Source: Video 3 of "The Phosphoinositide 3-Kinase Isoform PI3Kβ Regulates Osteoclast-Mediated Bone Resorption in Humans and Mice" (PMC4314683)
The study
The authors use PI3Kβ-deficient mice and the PI3Kβ-selective inhibitor TGX221 to test what this kinase does in the development and function of osteoclasts, the large multinucleated cells that resorb bone.

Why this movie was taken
It appears to be the vehicle control for a test of acute PI3Kβ inhibition in osteoclasts that have already formed. Mouse myeloid progenitors expressing Lifeact-EGFP (green, binds filamentous actin) were cultured with M-CSF and RANKL (50 ng/ml each); in the related fixed-cell experiment treatment began 3 days after RANKL, when mature osteoclasts with actin rings at their periphery are present. Vehicle is 0.1% DMSO or ethanol. The label is absent in the first frame and present in the last. Live imaging, single panel; probably wild-type for PI3Kβ, though this is not stated for this file. Scale bar 10 µm; frame interval and duration not given.

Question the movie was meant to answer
How is filamentous actin distributed in mature osteoclasts over time, before and after vehicle is added?

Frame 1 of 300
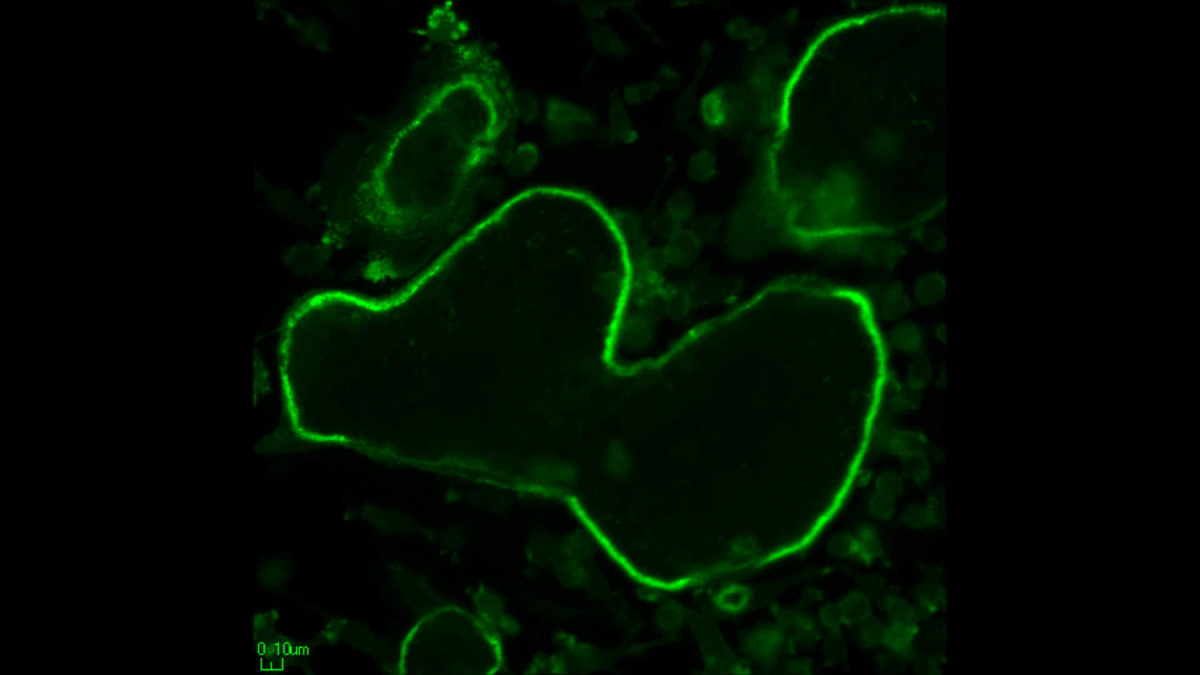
These mature osteoclasts, formed by fusion of myeloid precursors under M-CSF and RANKL, are holding most of their adhesive actin in a belt at the cell edge. Lifeact-EGFP reports filamentous actin. In osteoclasts on glass or plastic, such belts are known to be packed podosomes: short-lived actin cores linked by a looser actin network and anchored through integrins, mainly αvβ3. Each core turns over within minutes, so a stable belt needs constant replacement. On bone, related structures condense into the sealing zone that encloses the resorption site. PI3K lipid products help control this actin, and this control asks whether vehicle alone disturbs it.

Before vehicle, the central osteoclast, over 200 µm across, has a nearly continuous belt and little filamentous actin over its interior. The belt is strong along the rounded lobes but thin and faint along part of the lower margin and beside the deep notch, so podosome density or edge adhesion probably varies locally. The smaller osteoclast above it differs: its ring lies inside the cell margin, is broken on one side, and has punctate actin outside it, suggesting a belt still assembling or being remodelled. The small surrounding cells are probably unfused precursors.

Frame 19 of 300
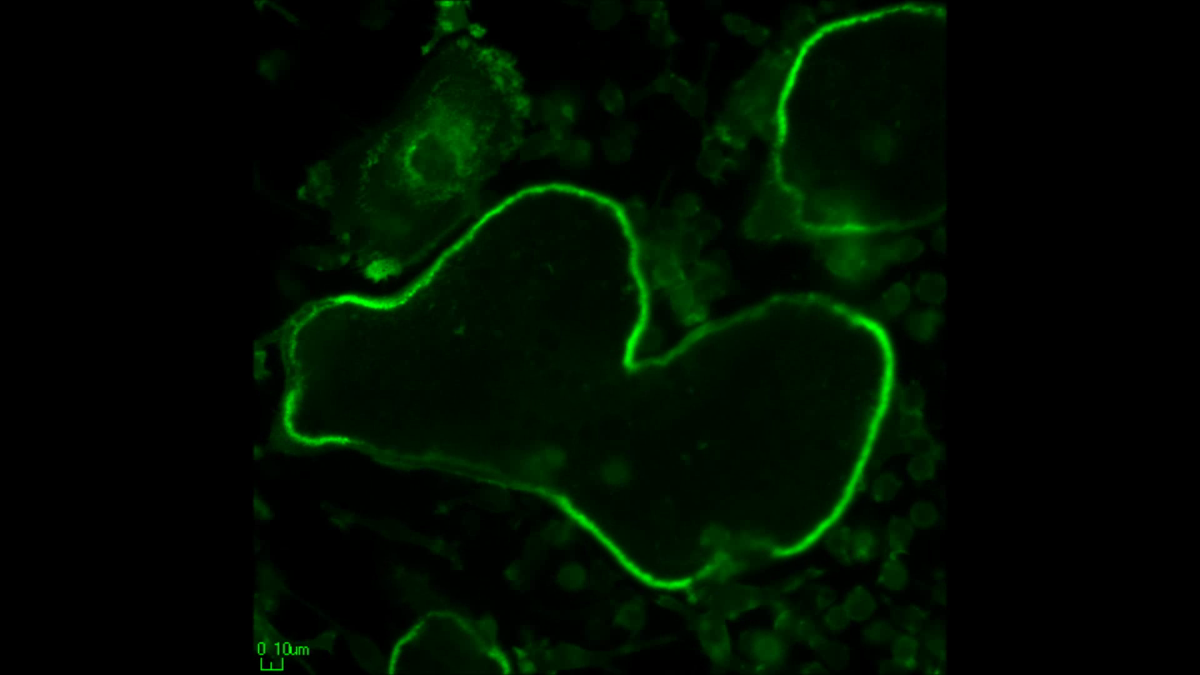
The osteoclasts are remodelling their actin before any vehicle label appears, so this is baseline behaviour. The small upper osteoclast is losing its ring. Across the five separate images of this interval the ring shrinks progressively toward the cell centre and becomes a small, diffuse circle, while punctate actin gathers at the cell's outer edge. This favours ring disassembly over assembly. Probably podosomes are lost on the ring's outer side and renewed further in, while new adhesions form at the periphery; inward actomyosin pull could contribute.

The central osteoclast keeps its belt but shifts it locally. The strong belt on the left side of the notch advances by up to about 10 µm and the far right lobe by about 3 µm, while the faint upper margin of the right lobe retreats by 6-9 µm. The belt also loosens and draws in slightly at the left end, and breaks along the lower right margin, where the edge pulls in beside small cells. Denser podosomes probably hold or advance an edge better than sparse ones.

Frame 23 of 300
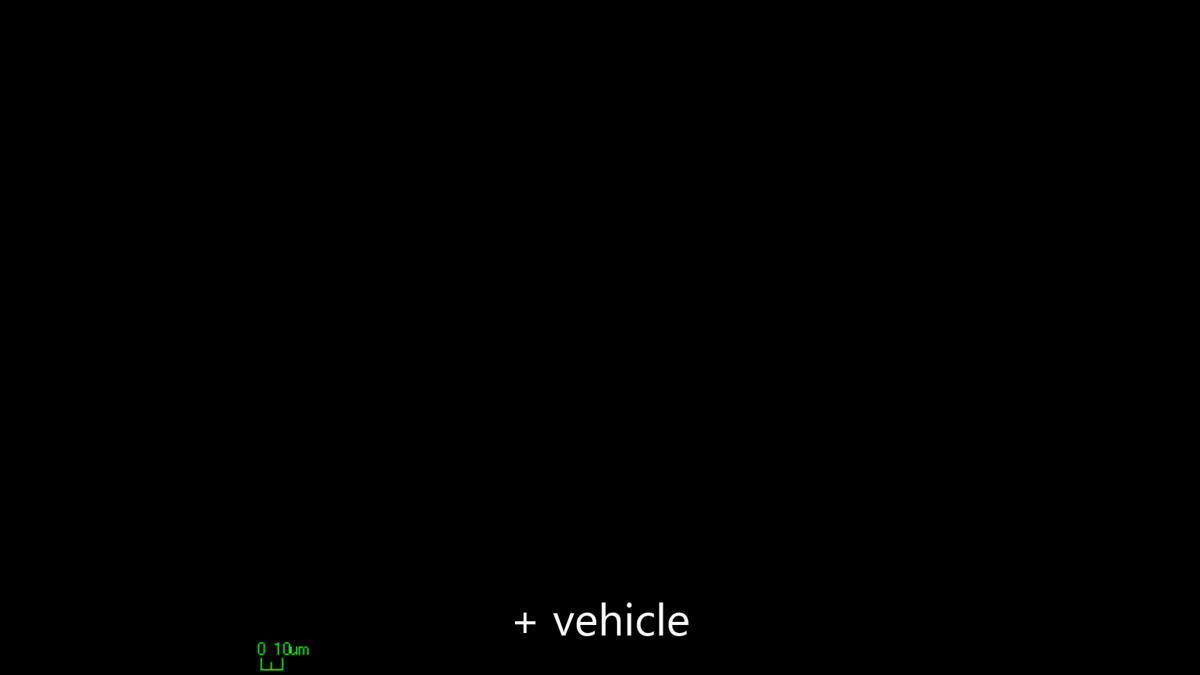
Vehicle is added here, and the osteoclasts cannot be judged stable or changing in the moments just before: the frames since the last view repeat one image. The blank field carrying the "+ vehicle" label marks the addition and is not a loss of Lifeact-EGFP or filamentous actin, since the whole field, background included, goes dark in a single step. How much real time the blank stands for is not shown.

The last visible state is therefore the baseline. The central osteoclast holds a strong podosome belt around its lobes, a thin one along part of its lower margin, and a gap at the lower right edge beside small cells. The small upper osteoclast keeps only its shrunken inner ring and peripheral puncta. Because these weak points existed before treatment, later breaks or retraction there could not simply be blamed on the solvent. Dilute DMSO or ethanol would be expected to leave podosome turnover largely intact, but adding liquid can itself disturb cells through flow, temperature or a focus shift, which this control also tests.

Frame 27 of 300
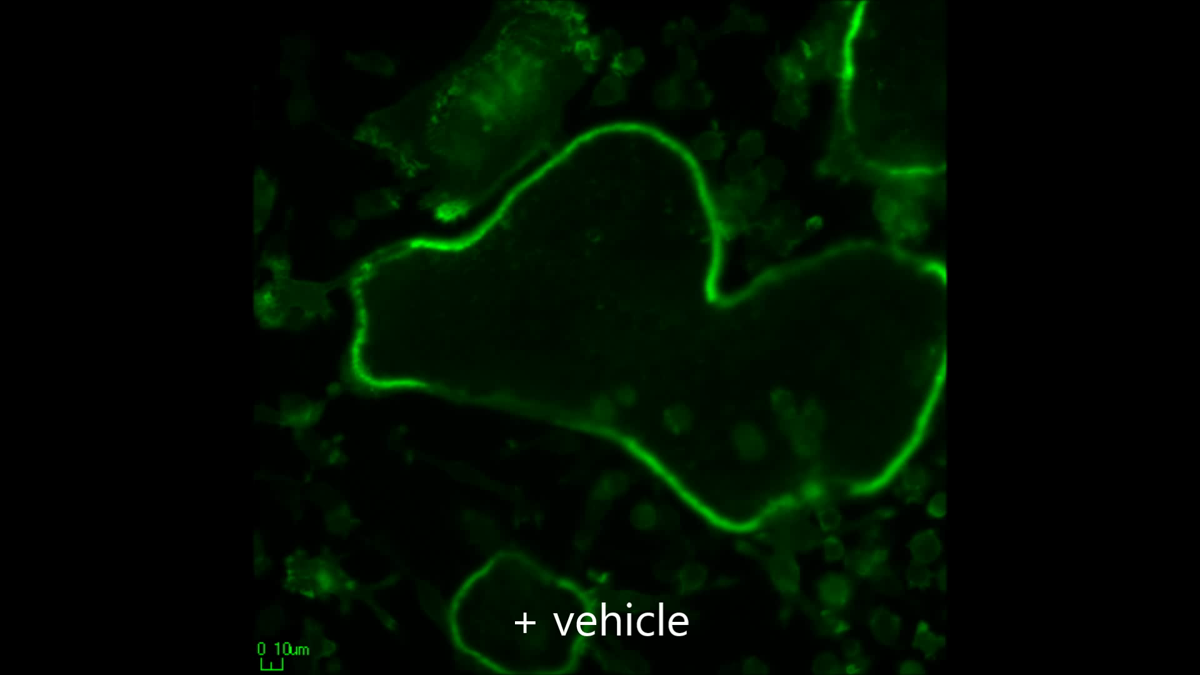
The osteoclasts keep their podosome belts through the vehicle addition, so neither the solvent nor the act of adding it has caused an immediate loss of filamentous actin. The central osteoclast still has a strong belt around its lobes, and two neighbours, one below and one at the upper right, also show well-defined belts. The field has shifted by about 40 µm, so the central cell's far right tip is now outside the view, and this first image is softer, so a dimmer belt here need not mean less actin. Integrin anchorage and actin assembly must still be balancing podosome loss, although a slower effect cannot be excluded.

The weak points match the baseline: the lower margin is thin, the left end is loosened into granular strands, and the lower right edge is interrupted beside small cells. The upper osteoclast has now lost its inner ring, leaving hazy central actin bordered by puncta and more puncta at its edge, which completes a loss that began before treatment. The osteoclast's own nuclei probably exclude the label and show as a cluster of faint dark discs near the notch. The dim bright bodies inside its outline are therefore more likely small cells lying over it; fusion is not shown.

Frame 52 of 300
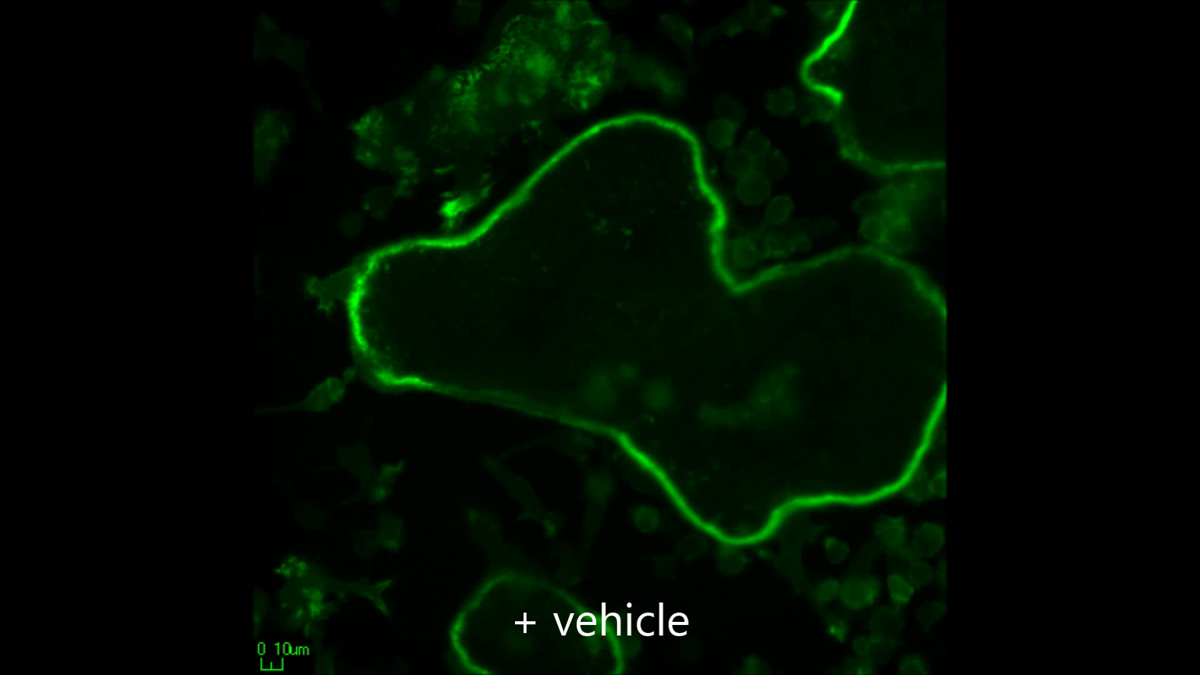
After vehicle, the central osteoclast is repairing its podosome belt, so the machinery that assembles podosomes still works. The gap at its lower right edge narrows first and closes within the first third of this interval, then holds as an unbroken band while the lobe beside it edges outward. New podosomes probably formed from both ends of the break; fusion with the small cell lying there is possible but not shown. At the left end, the loose upper strands condense into one belt while the lower corner becomes broader and more granular, so podosomes are being redistributed rather than lost overall.

Edges still move both ways. The strong belt beside the notch advances, whereas the faint upper right margin retreats, in line with the baseline pattern. The upper right osteoclast pushes out a sharp, belt-lined bulge. The small upper osteoclast stays without a ring, its actin now in scattered puncta and short streaks, and pulls back from its large neighbour, continuing its pre-vehicle course.

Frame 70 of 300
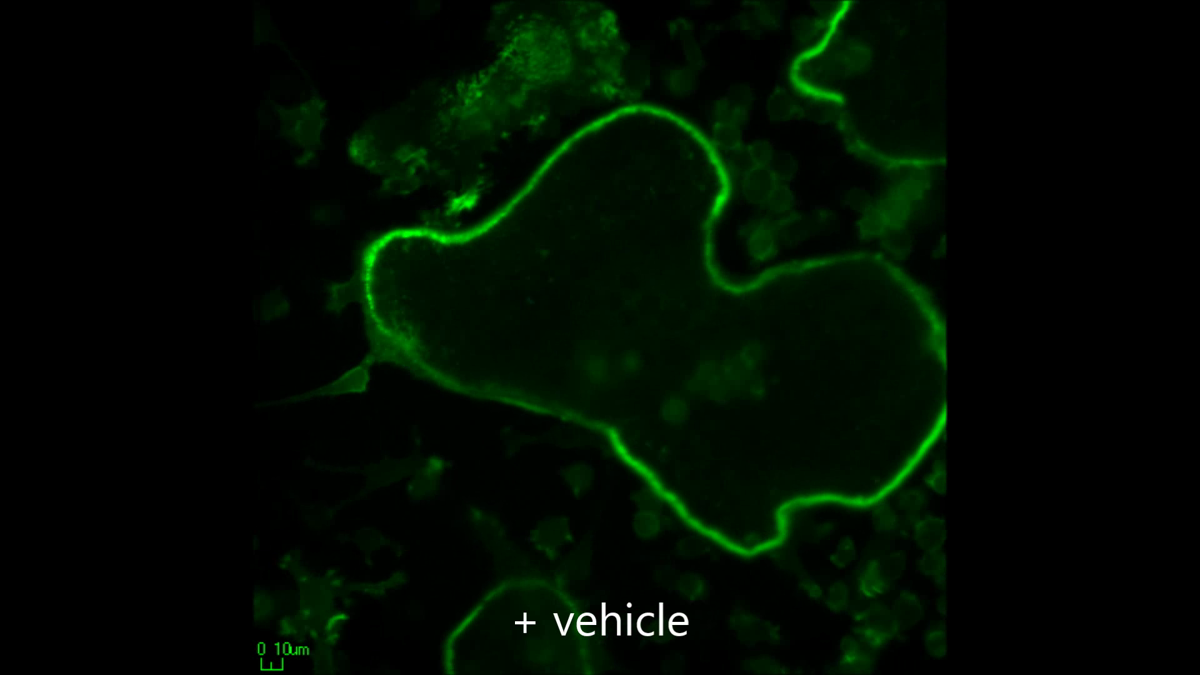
The central osteoclast is giving up adhesion at its lower left corner while extending elsewhere, so its belt is being moved rather than dismantled. At that corner the bright band first breaks into a wide fan of grains, and only then does the edge draw inward, by roughly 10 µm or more, leaving a dim, thin margin. That order suggests podosome dispersal loosens integrin anchorage and lets contractile tension pull the edge in. A spindle-shaped precursor touching the corner shifts with it and becomes more taut, probably because it is being pulled, though it could be migrating.

The strongly belted upper left shoulder and upper lobe move outward, and the lower lobe bulges further. Below the upper lobe, the notch flank thins and retreats, rounding the notch. The upper right osteoclast likewise extends its belted bulge while its fainter lower margin withdraws. This local exchange continues under vehicle, with no general loss of filamentous actin.

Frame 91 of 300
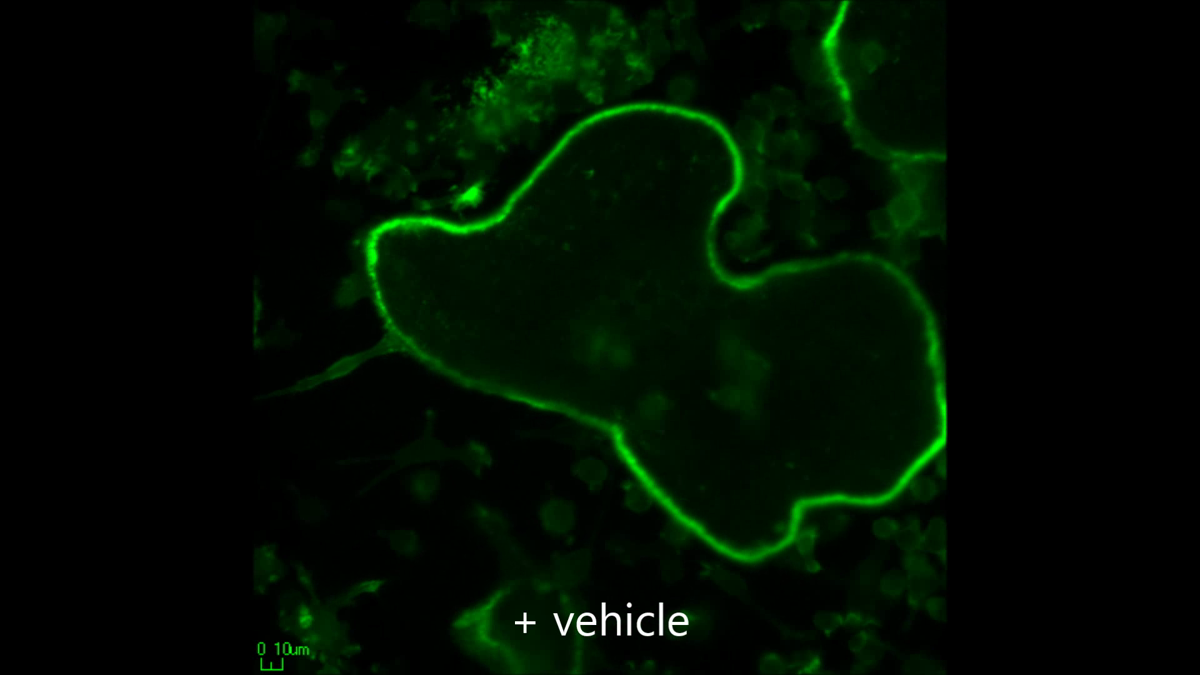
The osteoclasts are now diverging: the central cell restores its belt while two neighbours lose shape. At the central cell's lower left corner, the loose actin grains clear and a single thin belt forms along the retracted edge, so podosomes probably reassemble once tension has been released. Its upper lobe pushes several micrometres into the precursors beside the notch, while the upper right margin keeps retreating.

The upper right osteoclast reverses its extension. Its rounded bulge first sharpens to a point, then withdraws by roughly 15 µm, mostly late in the interval, leaving a straighter, beaded belt. This weakens my suggestion that strong belts hold or advance an edge: adhesion strength probably has to be weighed against contractile pull. In the osteoclast below, the smooth ring folds into a hook and then spreads into a broad, hazy band. The small upper osteoclast's actin scatters further. Vehicle alone therefore coexists with substantial belt failure, although ring loss was already occurring before addition.

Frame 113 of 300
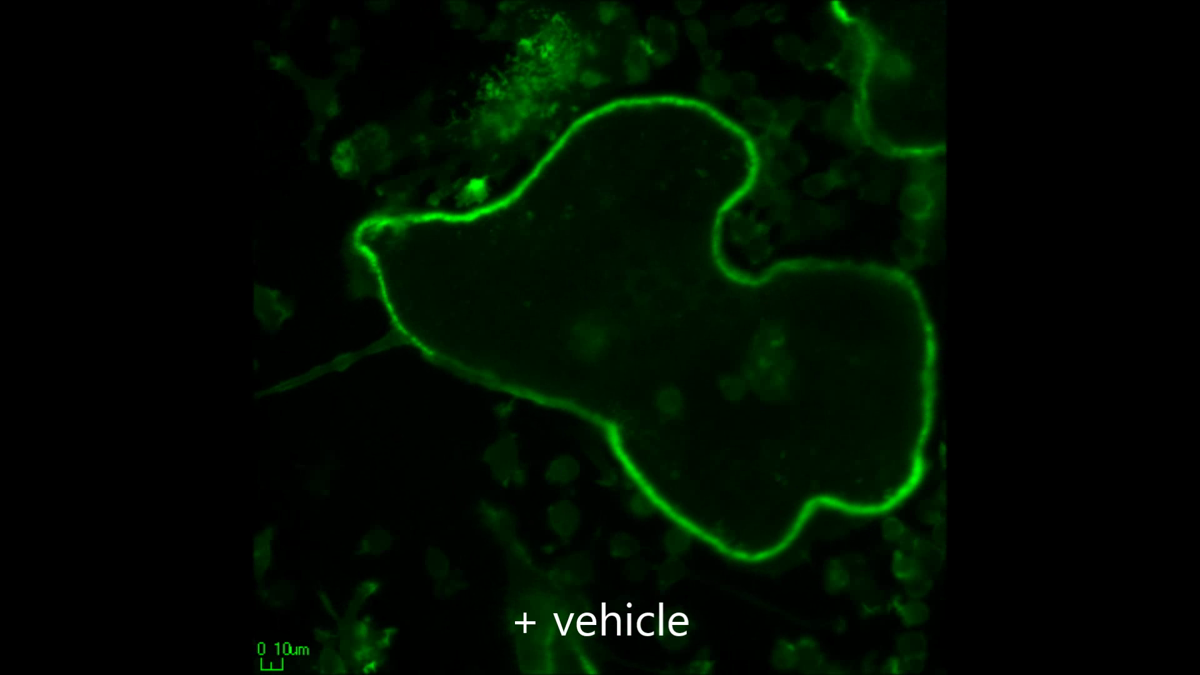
The central osteoclast is now rounding off an overextended corner without losing its belt, so retraction need not follow podosome dispersal as it did earlier at the lower left. The pointed right-hand corner draws in by roughly 10 µm. Its belt thickens as it does so, then evens out into a smoother, slightly frayed arc. Podosomes are probably crowded together as contractile tension shortens the edge, then turned over. The step beside the lower lobe smooths into a slope after the small cell touching it moves off.

Elsewhere the upper lobe and upper left corner advance several micrometres. That corner sharpens around loose actin grains, much as the upper right neighbour's bulge sharpened before collapsing. That neighbour retracts again, mostly late, and its belt breaks along the withdrawing side. The lower osteoclast loses its hook to diffuse haze and a few strands, while the small upper osteoclast's actin gathers into a meshlike patch. Belt failure therefore remains cell-specific under vehicle.

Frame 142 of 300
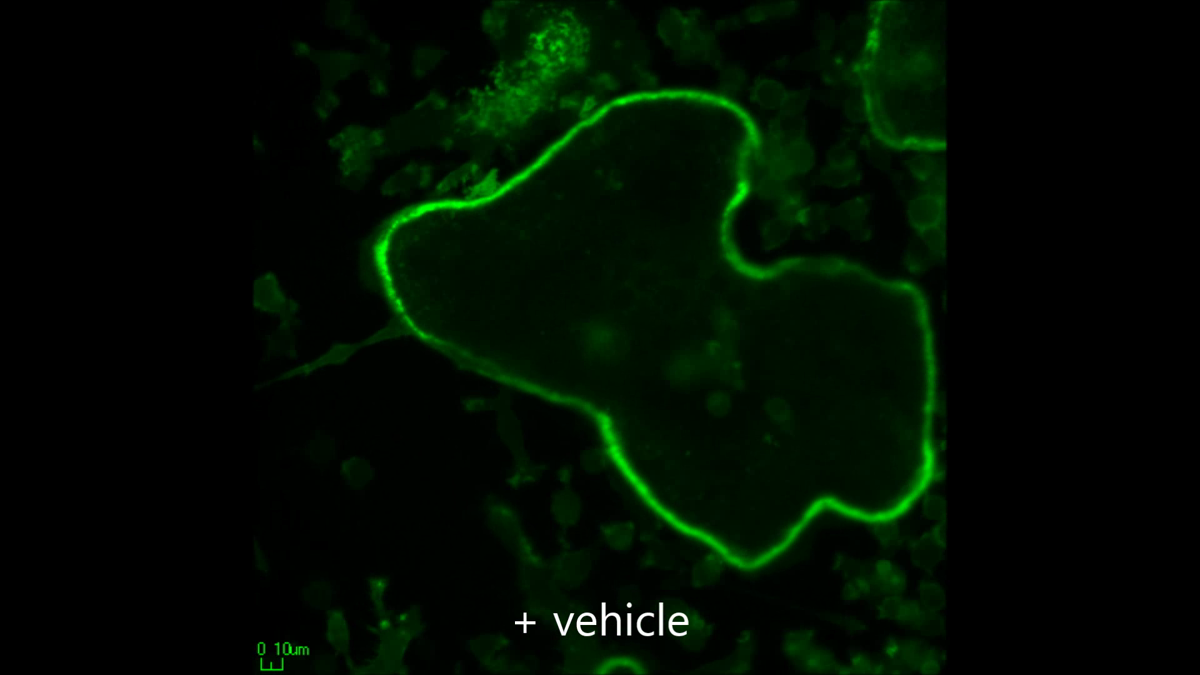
The central osteoclast resolves its sharpened upper left corner without losing its belt, again separating retraction from belt failure. The tip's actin tightens into a band, crumples into a bright clump, then spreads along a blunt arc as the corner draws in by about 10 µm. Contractile tension is probably crowding the podosomes, which are then redistributed or replaced. A dim rim outside the arc is a small precursor: the star-shaped cell that was touching this end soon after vehicle has rounded up and flattened along the edge. Such close apposition could precede fusion, but fusion is not shown. The adjoining shoulder moves outward by several micrometres.

The lower lobe advances to a blunt point, while the upper lobe's notch-side flank becomes kinked late, beside crowded precursors; pressure from these cells is possible but not shown. The faint upper right margin keeps retreating.

The upper right osteoclast withdraws again, and its side belt becomes granular. The small upper osteoclast keeps a denser granular cluster without restoring its peripheral belt. The lower osteoclast's haze largely clears as a short belt arc appears nearby; it could be a re-formed ring or another cell's. Vehicle still shows no uniform effect.

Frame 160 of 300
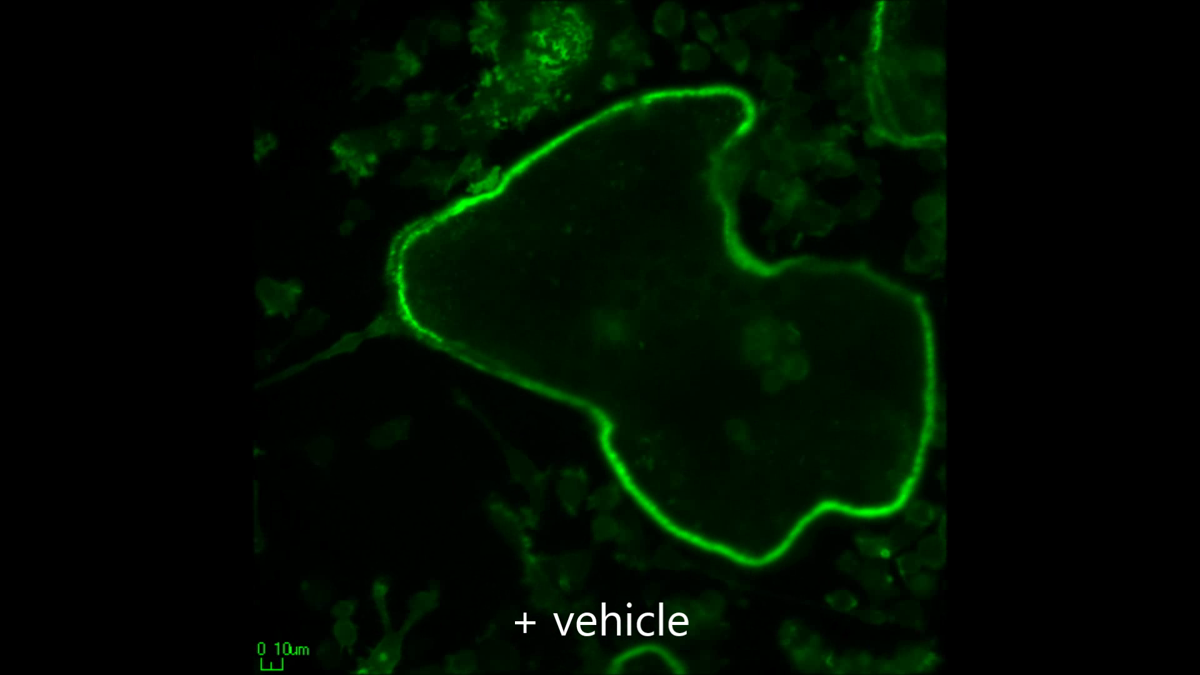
The central osteoclast is rebuilding its belt at the blunted left end while its notch flank gives way. As the left belt draws in by nearly 10 µm, actin grains line up just outside it, until two roughly parallel tracks run along the upper part of the arc. The precursor flattened against this edge narrows and loses its separate outline as the outer track appears. It may have fused, slipped under the osteoclast or spread too thinly to see; the movie does not separate these. New podosomes are probably forming in the outer track, though some could be remnants left behind by the retreating belt.

The kinked flank first straightens. Late in the interval it broadens, dims and pulls in by roughly 15 µm, leaving the belted lobe tip as a hook; podosome loss and contraction probably combine here. The lower right corner briefly thickens, then retracts with a continuous belt, as the right-hand corner did earlier.

The upper right osteoclast's belt fades and splits, and the small upper osteoclast's cluster loosens into scattered grains. The short belt arc below widens and advances, so belt growth and failure still coexist under vehicle.

